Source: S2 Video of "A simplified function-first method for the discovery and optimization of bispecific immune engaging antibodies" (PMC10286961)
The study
The authors build a modular plasmid for bi-specific T-cell engagers (BiTEs), proteins with one arm binding a tumour antigen and the other binding CD3 on T cells. Either arm can be swapped, and unpurified BiTE supernatant from transfected HEK293T cells is tested on co-cultures of T cells and target cells.

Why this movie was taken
It is one of a set comparing BiTEs with different arms on different target cells. Here the BiTE is CD19-1E2 (anti-CD19 arm plus 1E2, a new anti-CD3 arm). About 10 000 expanded primary human T cells (unlabelled) were plated with 2000 U87vIII human glioblastoma cells (EGFRvIII-positive, CD19-negative). Target cells carry a stable nuclear red fluorescent protein. Single panel: phase contrast (grey) overlaid with red fluorescence, Incucyte live imaging. Images hourly; printed clock 0 h to 2 d 18 h (66 h). Scale bar 400 µm; field 0.94 x 0.64 mm.

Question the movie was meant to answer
With this BiTE present, what happens over time to the number, shape and survival of the red-nucleus target cells, and how do the T cells behave around them?

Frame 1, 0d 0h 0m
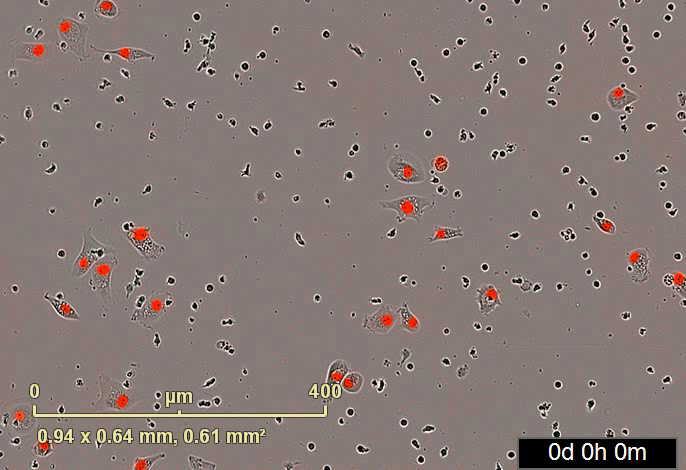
This co-culture tests whether T cells kill tumour cells that the engager should be unable to mark. The targets are U87vIII glioblastoma cells, large adherent cells whose nuclear red protein makes each one countable; the much smaller unlabelled cells scattered between them are the expanded human T cells. A BiTE normally works as a bridge: one arm holds a tumour antigen while the other gathers CD3 on the T cell, triggering receptor signalling, a synapse and release of perforin and granzymes, whatever the T cell's own specificity (PMC4624873). Here 1E2 could still bind CD3, but the anti-CD19 arm has no ligand on CD19-negative U87vIII. Killing would therefore suggest antigen-independent activation or alloreactivity. Survival and division are what a need for target binding predicts, but an inactive BiTE would give the same result.

At time zero the system looks unengaged. About 25 glioma cells are in view, most spread or spindle-shaped with compact, intact nuclei and granular cytoplasm, so they are attached and apparently viable. One is round with mottled red signal, perhaps dying or poorly attached. T cells outnumber them several-fold and lie mostly single or in small groups, many round, some elongated as if crawling. A few touch glioma cells, but at this density chance settling could explain that, and no large activation clusters have formed.

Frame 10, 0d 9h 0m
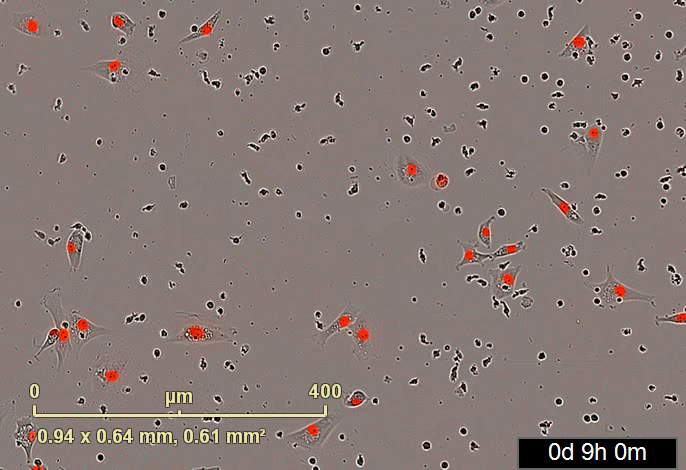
The glioma cells are migrating and cycling rather than dying, as expected if the anti-CD19 arm has nothing to hold on them. They repeatedly extend and retract processes, switch between spread and spindle shapes and travel tens of micrometres, while their nuclei stay compact. The count is roughly steady, at about 27, with some cells crossing the field edge. One spread cell right of centre rounds up at 6 h with its red signal spread through the cell body, as when the nuclear envelope breaks down; by 7 h two cells lie beside its spindle-shaped neighbour, and by 9 h all three are nucleated and spread. This was almost certainly mitosis, not killing, and its rounded stage fell within two hours.

T cells crawl and touch the targets, sometimes in small groups at the tips of glioma processes. The touched cells keep moving and stay attached, so these contacts are probably exploratory, without a lytic synapse. T cells also form no large clusters. The mottled round cell never respreads over nine hours, which favours it being dying or dead from the start.

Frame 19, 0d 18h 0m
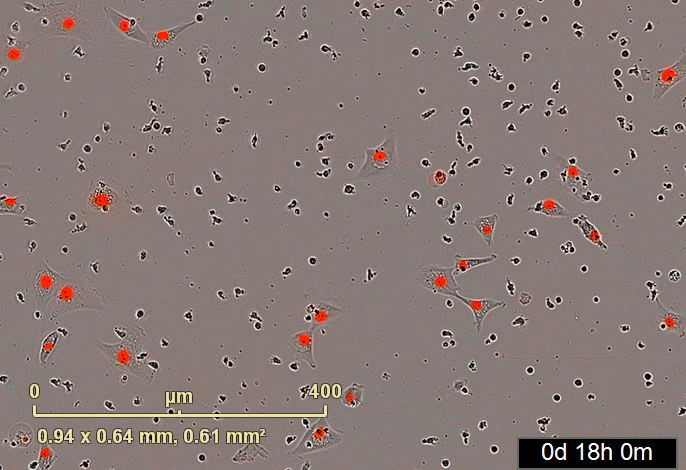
The glioma population still withstands the T cells: about 26 red nuclei remain, against 27 at 9 h, and most cells stay spread and motile. One large cell migrates about 220 µm across nine hours, sending a long process out ahead of itself at 11–13 h and then moving up along it as the process shortens, so its leading-edge adhesion and contractility look intact.

One target does die. At the lower-left edge, a cell rounds up by 10 h, swells as its red signal spreads and weakens by 14 h, and remains as a pale ghost at 18 h. This loss of nuclear protein suggests membrane rupture, perhaps secondary to apoptosis. A T-cell hit (for example by an alloreactive clone) is possible, but a single death could equally be spontaneous.

Contact and rounding alone do not predict death. Higher on the left, a target with T cells packed against it contracts at 12–14 h, then moves to the field edge and extends processes again, keeping its nucleus. A second cell, rounded at 11–12 h, is a spindle again by 13 h with one nucleus, so it had not divided. T cells remain dispersed, without the large clusters expected of broad activation.

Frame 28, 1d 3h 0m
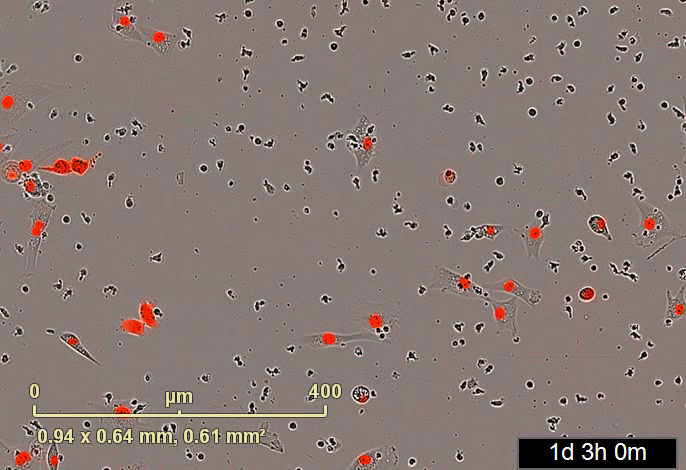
The glioma cells are now visibly dividing, so the T cells are not halting their cell cycle. At the left, a cell rounds up at 25 h, is two joined red-filled bodies at 26 h, and by 27 h has respread with two compact nuclei still touching, so it has divided. Two more single-nucleus cells nearby at 26 h each become a pair of bright red bodies by 27 h; in both pairs the nuclear protein fills much of the cell, as expected before daughter nuclei re-form and re-import it. About 30 red objects are in view, up from 26, partly through division and partly through edge traffic.

Some targets look less healthy. One at the left edge, with T cells close by, rounds up at 22 h and stays granular and rounded for five hours, too long for a routine mitosis, though it keeps a red nucleus. A pale, swollen neighbour is probably dying. Three more round up elsewhere by 27 h, and mitosis, detachment and early death remain possible for them. T cells stay mostly dispersed, with no broad activation clustering, so any killing appears sporadic.

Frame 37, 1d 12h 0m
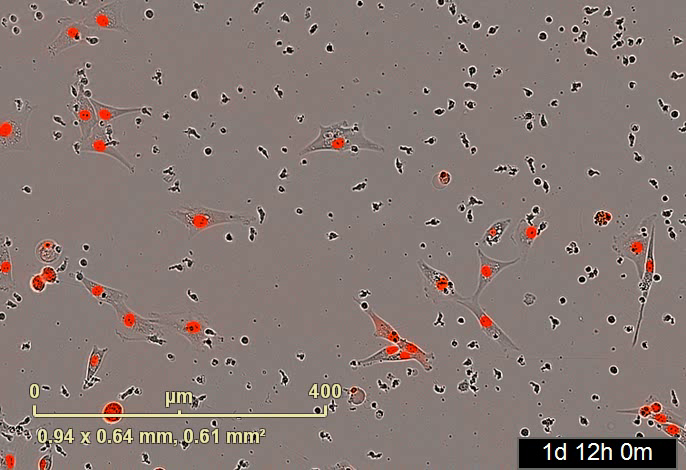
The glioma cells are now proliferating faster than they die, which fits a BiTE with no CD19 to grip. Both bright pairs of 27 h respread within an hour, and their red protein re-concentrates in compact nuclei as the envelopes re-form, confirming mitosis. More divisions follow: a cell high on the left rounds at 33 h, gives two red-filled bodies at 34 h, and by 35 h three nucleated cells occupy the place of two. In the lower centre, two spread neighbours enter mitosis together: at 35 h one is round and red-filled while the other is already a blebbed pair, and by 36 h four spreading daughters lie there with red still tinting their cytoplasm. A touching round pair at left probably contains new daughters too, while one large round red cell may be entering mitosis. About 35 red objects are in view, including several dying or dead cells and some edge traffic.

The long-rounded cell at the left edge has respread by 29–30 h. Two others rounded at 27 h do worse: one balloons into a pale ghost with a red remnant, the other becomes a shrunken granular clump, suggesting apoptosis. T cells remain dispersed and touch many surviving targets, so spontaneous death or occasional T-cell killing both remain possible.

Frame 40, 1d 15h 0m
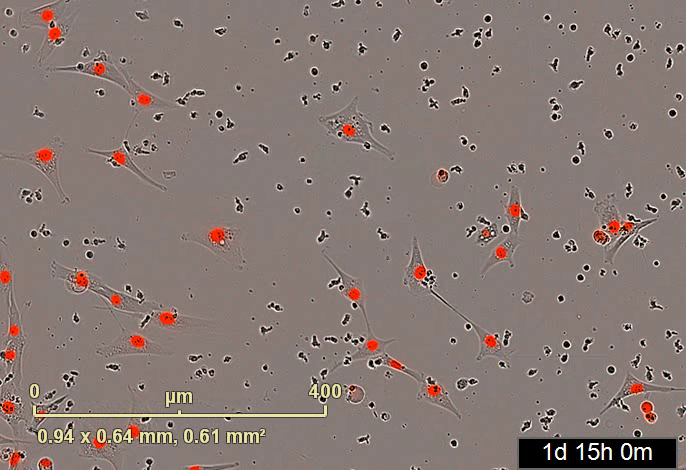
The glioma cells complete another round of divisions with T cells all around them, so neither cell-cycle entry nor cytokinesis is visibly blocked. The touching round pair at left flattens into two spread daughters within an hour, and the large round cell near the bottom becomes two spread cells by 37 h, confirming mitosis. In both cases faint nuclear protein still in the cytoplasm fades as new nuclei re-import it. The four lower-centre daughters clear their cytoplasm by 37 h, then lengthen and migrate apart. Roughly 38 red objects are now in view, including a few dead cells and some edge traffic.

The swollen ghost keeps its red remnant while living gliomas crawl past or beneath it. Two small round bodies at lower right stay rounded throughout, unlike normal daughters, so they may be dying. A granular cell right of centre shrinks with dark bodies against it; T-cell attack is possible but unproven. Elsewhere, dispersed T cells touch targets that stay spread and motile.

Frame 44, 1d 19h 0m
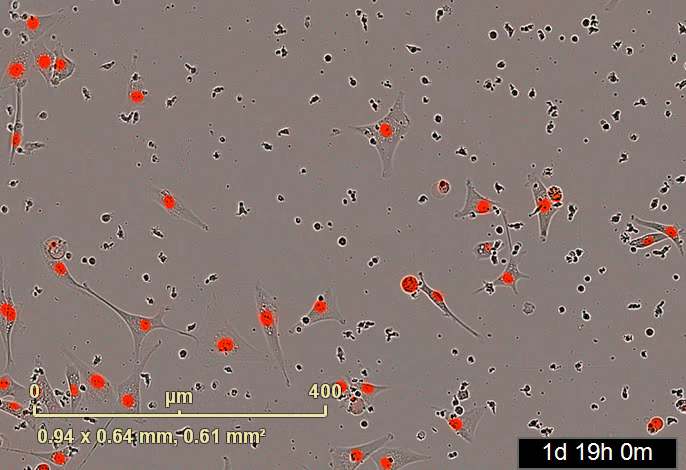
The glioma cells still move and hold their attachments among the T cells, with no wave of killing. About 38 red objects remain, dead ones included, so visible numbers have plateaued over these four hours. Two neighbours on the left draw apart until only a thin process joins them, and the lower-centre four keep dispersing, as expected of intact adhesion and contractility.

In the middle, one cell of a linked pair shortens its long process and moves roughly 100 µm toward its partner, mostly after 41 h. That partner, touched by small dark bodies (probably T cells) at 39 h, is round by 43 h with red throughout its body. Mitosis is likely, but injury is possible; division or respreading would decide. Near the lower-left edge, a red-filled round cell at 41 h is followed by two such bodies at 42 h, a probable division.

The pale ghost and mottled round cells do not recover; one seems carried along by a migrating neighbour. T cells remain dispersed, again without activation clusters.

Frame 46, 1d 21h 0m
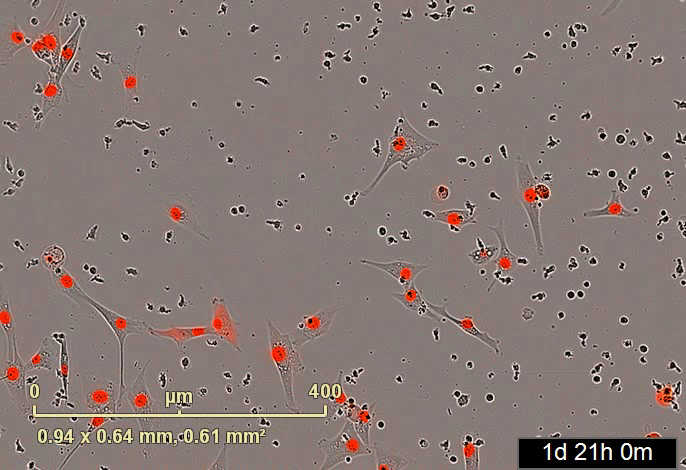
The glioma cells keep dividing among the T cells, and one now completes visible mitosis in about two hours. On the lower left, a broad, flat cell at 43 h is compact and oval by 44 h, its nuclear protein filling the cell body. By 45 h two spread daughters lie there, with red already concentrating in new nuclei but still tinting their cytoplasm, so re-import is incomplete. The round cell in the middle that might have been injured was also dividing: two nucleated, spreading cells replace it by 44 h, so the T-cell contact seen earlier did not prevent cytokinesis.

About 39 red objects remain in view, including dead ones, because edge traffic offsets some divisions. The ghost and mottled round cells persist. A red cell near the lower-right edge is now irregular with several dark bodies against it, and a lower-left cell has narrowed sharply with probable T cells at both ends. Attack is possible there, but neither death is established. Elsewhere T cells remain dispersed.

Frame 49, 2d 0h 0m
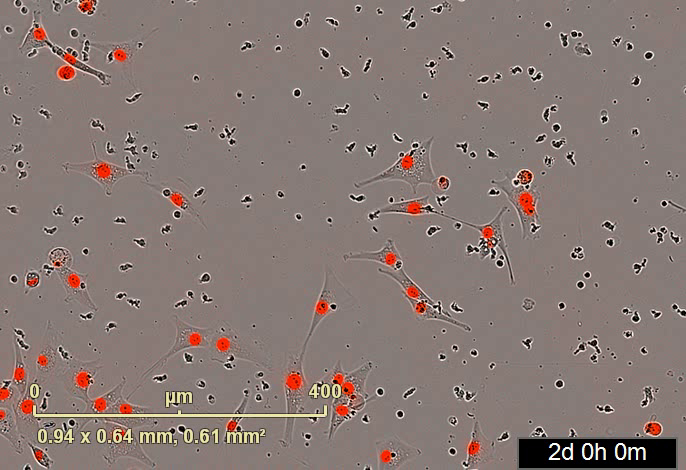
The glioma cells finish their latest division and keep migrating, still without any general T-cell attack, but one cell now dies with small dark bodies around it. At the top edge, a target with a smooth red nucleus at 46–47 h is by 48 h a ragged, granular red mass ringed by dark bodies. T cells or apoptotic blebs could both look like that, so a T-cell kill is possible but not shown.

In the lower-left daughters, nuclear import catches up between 45 and 46 h: the red cytoplasmic tint clears into compact nuclei, and both cells are well spread by 47–48 h. Motility stays vigorous: an isolated cell at right travels about 100 µm in two hours to join a neighbour, while one member of the upper-left group probably moves a similar distance in the last hour. In that group, another cell is round and red-filled at 48 h, possibly entering mitosis.

About 40 red objects remain, including dead ones. The irregular cell contacted at lower right appears to leave the field, so its fate is unknown. The narrowed lower-left cell crawls up beside the ghost with its nucleus intact at 47 h, then is probably the small rounded cell there at 48 h; retraction or injury both fit. The vacuolated cell right of centre, its nuclear signal weak, now lies against a healthy spread neighbour, and its fate stays open. T cells remain dispersed.

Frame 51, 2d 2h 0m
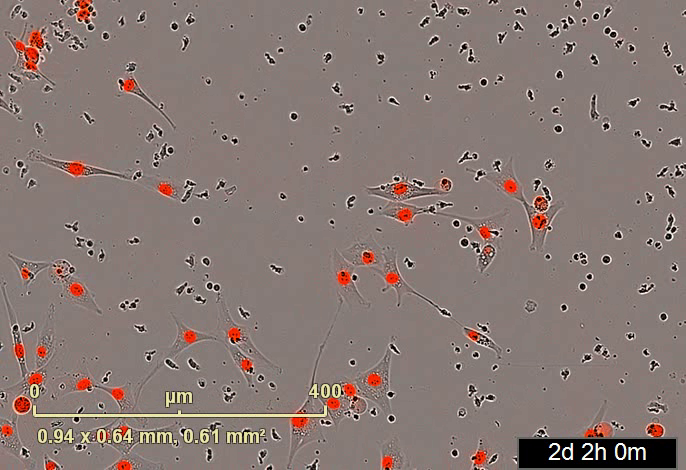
The glioma cells divide again among the T cells, and one completes mitosis so quickly that its rounding falls between hourly images. Near the lower left, a cell still spread at 48 h is replaced by two red-filled, already spreading daughters at 49 h. By 50 h their cytoplasm has cleared and both nuclei are compact, as expected of re-import after the envelopes re-form. The upper-left group holds four red bodies at 49 h instead of three. Three are smooth nuclei in spread cells, so its round cell probably divided, but the fourth is condensed and granular with several T cells against it, and by 50 h is a ragged mass. It is probably dying, and a T-cell hit or a failed mitosis both fit. Another cell at the lower-left edge is round and red-filled at 50 h, possibly entering mitosis.

A small rounded cell beside the ghost respreads by 49 h with its nucleus, so rounding there was reversible. The vacuolated cell right of centre separates from its neighbour as an elongated body that keeps its vacuoles and a weak red nucleus. At lower right, a spread, nucleated glioma crawls in from below with a pale, swollen red body against its side, probably an older corpse. The top-edge mass stays ragged, with dark bodies pressed around it. T cells remain mostly dispersed, without large activation clusters.

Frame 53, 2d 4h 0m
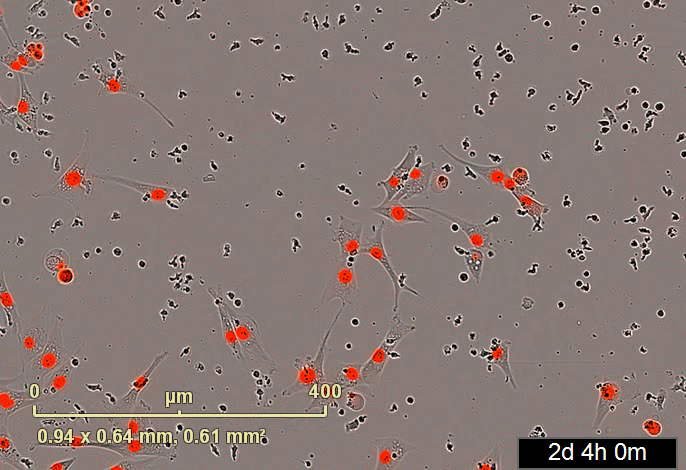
The glioma cells complete at least two more divisions within this two-hour interval, still with T cells close by. In the middle, a vacuolated spindle cell at 50 h is replaced by two compact, red-filled bodies at 51 h, which are separate, spreading cells with concentrated nuclei by 52 h. To its right, a spread cell beside a persistent mottled round body follows the same course, although its daughters still look narrow and partly overlapped. The round cell at the lower-left edge gives way to two close red bodies at 51 h, so it probably divided too.

Beside the old ghost, a spread cell rounds abruptly between 51 and 52 h with red throughout its body, probably entering mitosis rather than dying. About 43 red objects are in view, including dead ones. Small dark bodies, probably T cells, press against two narrow, migrating gliomas, but both remain attached and nucleated. T cells otherwise stay dispersed, consistent with the lack of CD19.

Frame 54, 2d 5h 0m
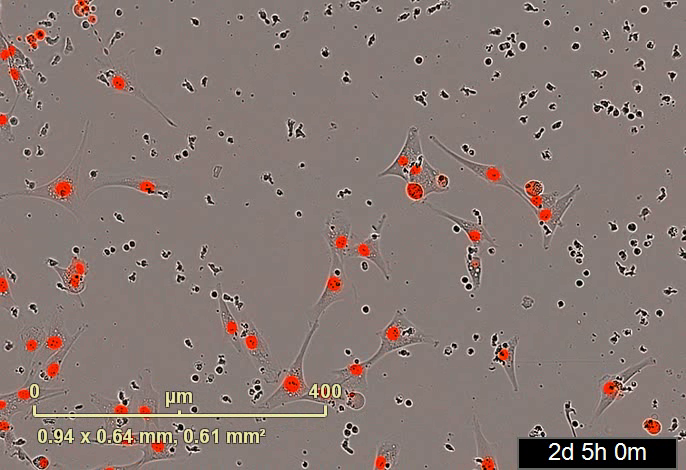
The glioma cell beside the old ghost was dividing, not dying. Round and red-filled at 52 h, it is replaced by two red nuclei in a respreading pair lying over or against the ghost. Their cytoplasm is still tinted, so the new envelopes have formed but nuclear re-import is incomplete. T cells touch the pair's edges without visibly stopping division. In the upper-middle group, a flat cell at 52 h gives way to a round, red-filled one, which has probably entered mitosis. The narrow daughters to its right have now spread.

The narrowed lower-left cell with dark bodies on it has left its place. A broader, nucleated cell just below is probably the same one, so that contact looks non-lethal. Near the upper-left edge, a clustered red body separates into small pieces, suggesting apoptotic fragmentation of unknown cause. Two lower-right gliomas with T cells against them stay attached and nucleated, and T cells remain dispersed.

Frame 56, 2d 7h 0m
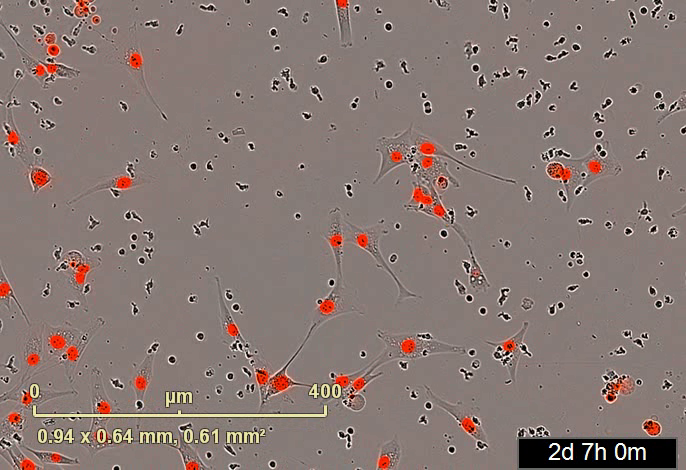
The glioma population keeps dividing, but one T-cell-contacted target now dies, a strong candidate for a T-cell kill. At lower right, a cell that was spread with long processes, a compact nucleus and small dark bodies against it at 53 h is contracted and blebbed an hour later, its red signal broken into pieces, and at 55 h it has not respread. The pale, swollen red body at its side is not part of this collapse: it looks like the corpse the cell was already carrying when it crawled into view. So fast a collapse suggests apoptosis, perhaps granzyme-driven. Contact doesn't prove the cause, though, and a CD19-independent hit or spontaneous death both fit. My last note judged this cell attached and nucleated, which did not predict survival; its contacted neighbour to the left does remain so.

The round cell in the upper-middle group was in mitosis: two red-filled daughters appear at 54 h and are spreading with concentrated nuclei by 55 h. On the left, a broad cell shortens, then rounds with red throughout, probably entering mitosis. T cells remain dispersed, so killing is not general.

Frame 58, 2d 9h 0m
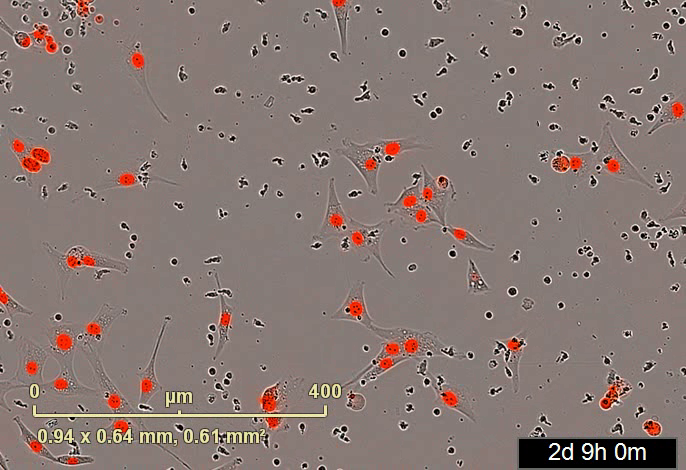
The glioma cells keep proliferating and migrating, while the contacted cell that collapsed at lower right breaks down further. The round cell on the left was in mitosis: it stays rounded at 56 h, then becomes two adjoining red-filled daughters by 57 h. The daughters beside the old ghost now have compact nuclei and long processes, so both nuclear import and adhesion have recovered. The upper-middle cells pull apart, one retracting its long process.

At lower right, the dead target is now a granular clump of red fragments with dark bodies against it, and the pale corpse beside it is breaking up too; this fits completed death but is not proof of its cause. Near the bottom centre, two spread neighbours contract into red-filled bodies at 56 h; by 57 h one is ragged and granular. Mitosis or injury could explain the contraction, and respreading or fragmentation would help decide. The contacted cell nearby remains attached and nucleated. T cells stay dispersed, so there is still no general, engager-driven killing.

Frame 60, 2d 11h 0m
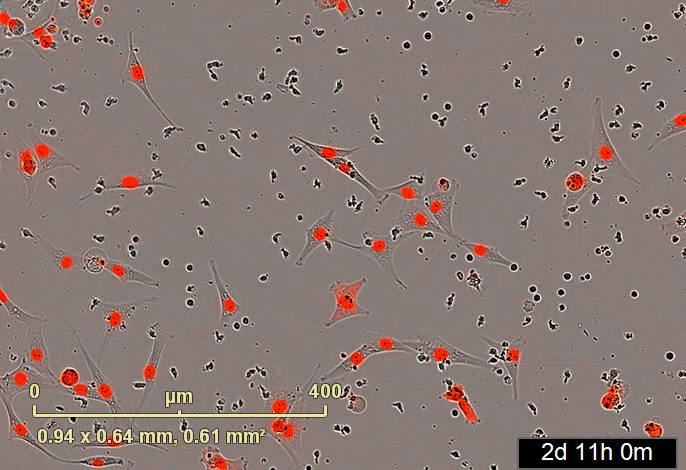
The glioma cells go through another burst of mitosis. At the top edge, a spindle cell rounds up red-filled at 58 h and is replaced by two adjoining red bodies at 59 h, so it probably divided. An isolated central cell also rounds at 58 h, then respreads with red still in its cytoplasm. Its nuclear signal is not clearly split, so very close daughters or failed cytokinesis are both possible. The contracted bottom-centre neighbours respread with about three nuclei, which favours division over the injury I considered. At lower left another cell rounds, probably entering mitosis.

The vacuolated cell right of centre now dies: it shrinks at 58 h and collapses into a granular clump with a red remnant by 59 h, cause unknown. Below it, a spread glioma is by 59 h two red-filled bodies joined at a narrow waist. That form favours division, although the upper body is blebbed and dark cells lie against it, so injury is not excluded. The heavily contacted neighbour stays attached and nucleated, and T cells elsewhere remain dispersed, so killing is still not general.

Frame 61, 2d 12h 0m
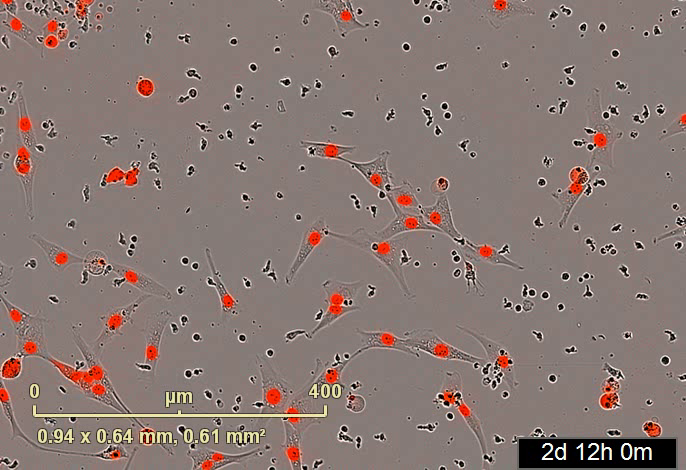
The glioma cells are still in a burst of mitosis, and T-cell contact does not stop it. On the left, a flat spindle cell with T cells along its processes at 59 h is replaced by two adjoining red-filled bodies at 60 h, so rounding and cleavage fell between images; T cells still touch both. The round lower-left cell gives way to what are probably two spreading daughters, cytoplasm still tinted, beside older neighbours. The isolated central cell now clearly forms two cells with separate compact nuclei, so it divided and failed cytokinesis is excluded. New mitotic entries are likely in a cell high on the left, now round and red-filled, and in one at the lower-left edge.

The narrow contacted body at lower right has extended a long process with a nucleus, next to a second red body covered by dark cells. That favours division over attack, though the second body's fate is open. Its heavily contacted neighbour remains attached and nucleated, and T cells stay dispersed.

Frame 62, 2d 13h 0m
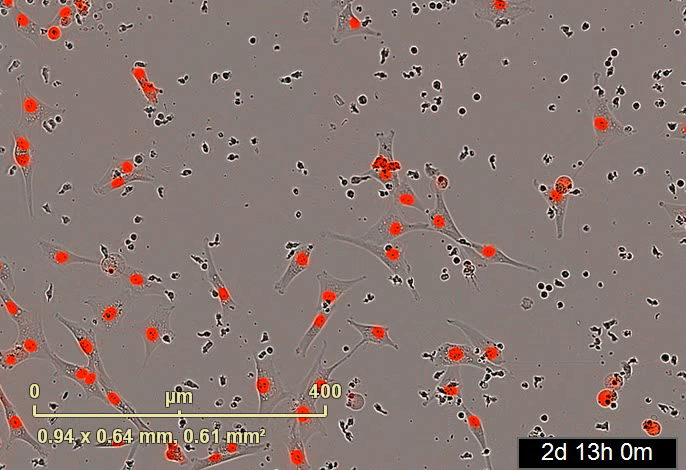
The glioma cells finish more divisions, but one central cell has changed abruptly in a way that could be death. The left pair with T cells alongside respreads, its red protein concentrating into two compact nuclei, so T-cell contact did not stop mitotic exit. The isolated central daughters lengthen and draw apart with dark bodies, probably T cells, between them. At lower right, the body covered by dark cells shows spread cytoplasm and a red nucleus and has separated from its partner, which strengthens the case for division over attack.

In the upper-middle group, the flat spindle cell at the end is gone, and a lobed, red-filled mass sits on its neighbour. It probably retracted about 80 µm; blebbing apoptosis or vigorous mitotic blebbing would both fit, and T cells lie nearby. High on the left, the round cell becomes elongated, with a granular lower part, so division is not yet assured. T cells remain dispersed, without a general attack.

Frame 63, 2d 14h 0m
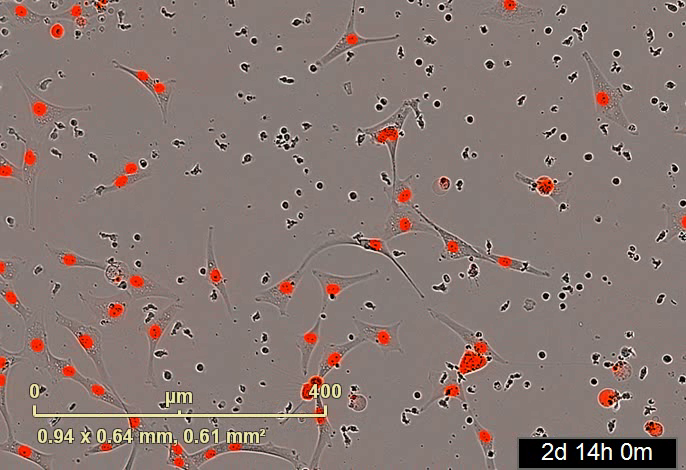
The glioma cells resolve one apparent death as survival and enter new divisions. In the upper-middle group, the lobed, red-filled mass of 61 h has flattened within an hour and regrown several processes, including one reaching down to its neighbour. Apoptosis would not normally reverse like that, so mitotic or other reversible blebbing is the better reading, although overlap hides whether there are two daughters. High on the left, the elongated cell is now two spread cells with separate compact nuclei, so it divided.

In the lower centre, a spread cell with T cells near its processes has gone and a touching pair of red-filled round bodies lies beside its place, with fine threads, probably retraction fibres, pointing back; this is probably its division.

At lower right, the heavily contacted cell stays attached and nucleated, with its long process still extended and only a few dark bodies on it. The spread glioma beside it has contracted into an angular body with red throughout. Mitosis or a T-cell attack remain possible for that neighbour; cleavage or fragmentation would decide. T cells elsewhere stay dispersed.

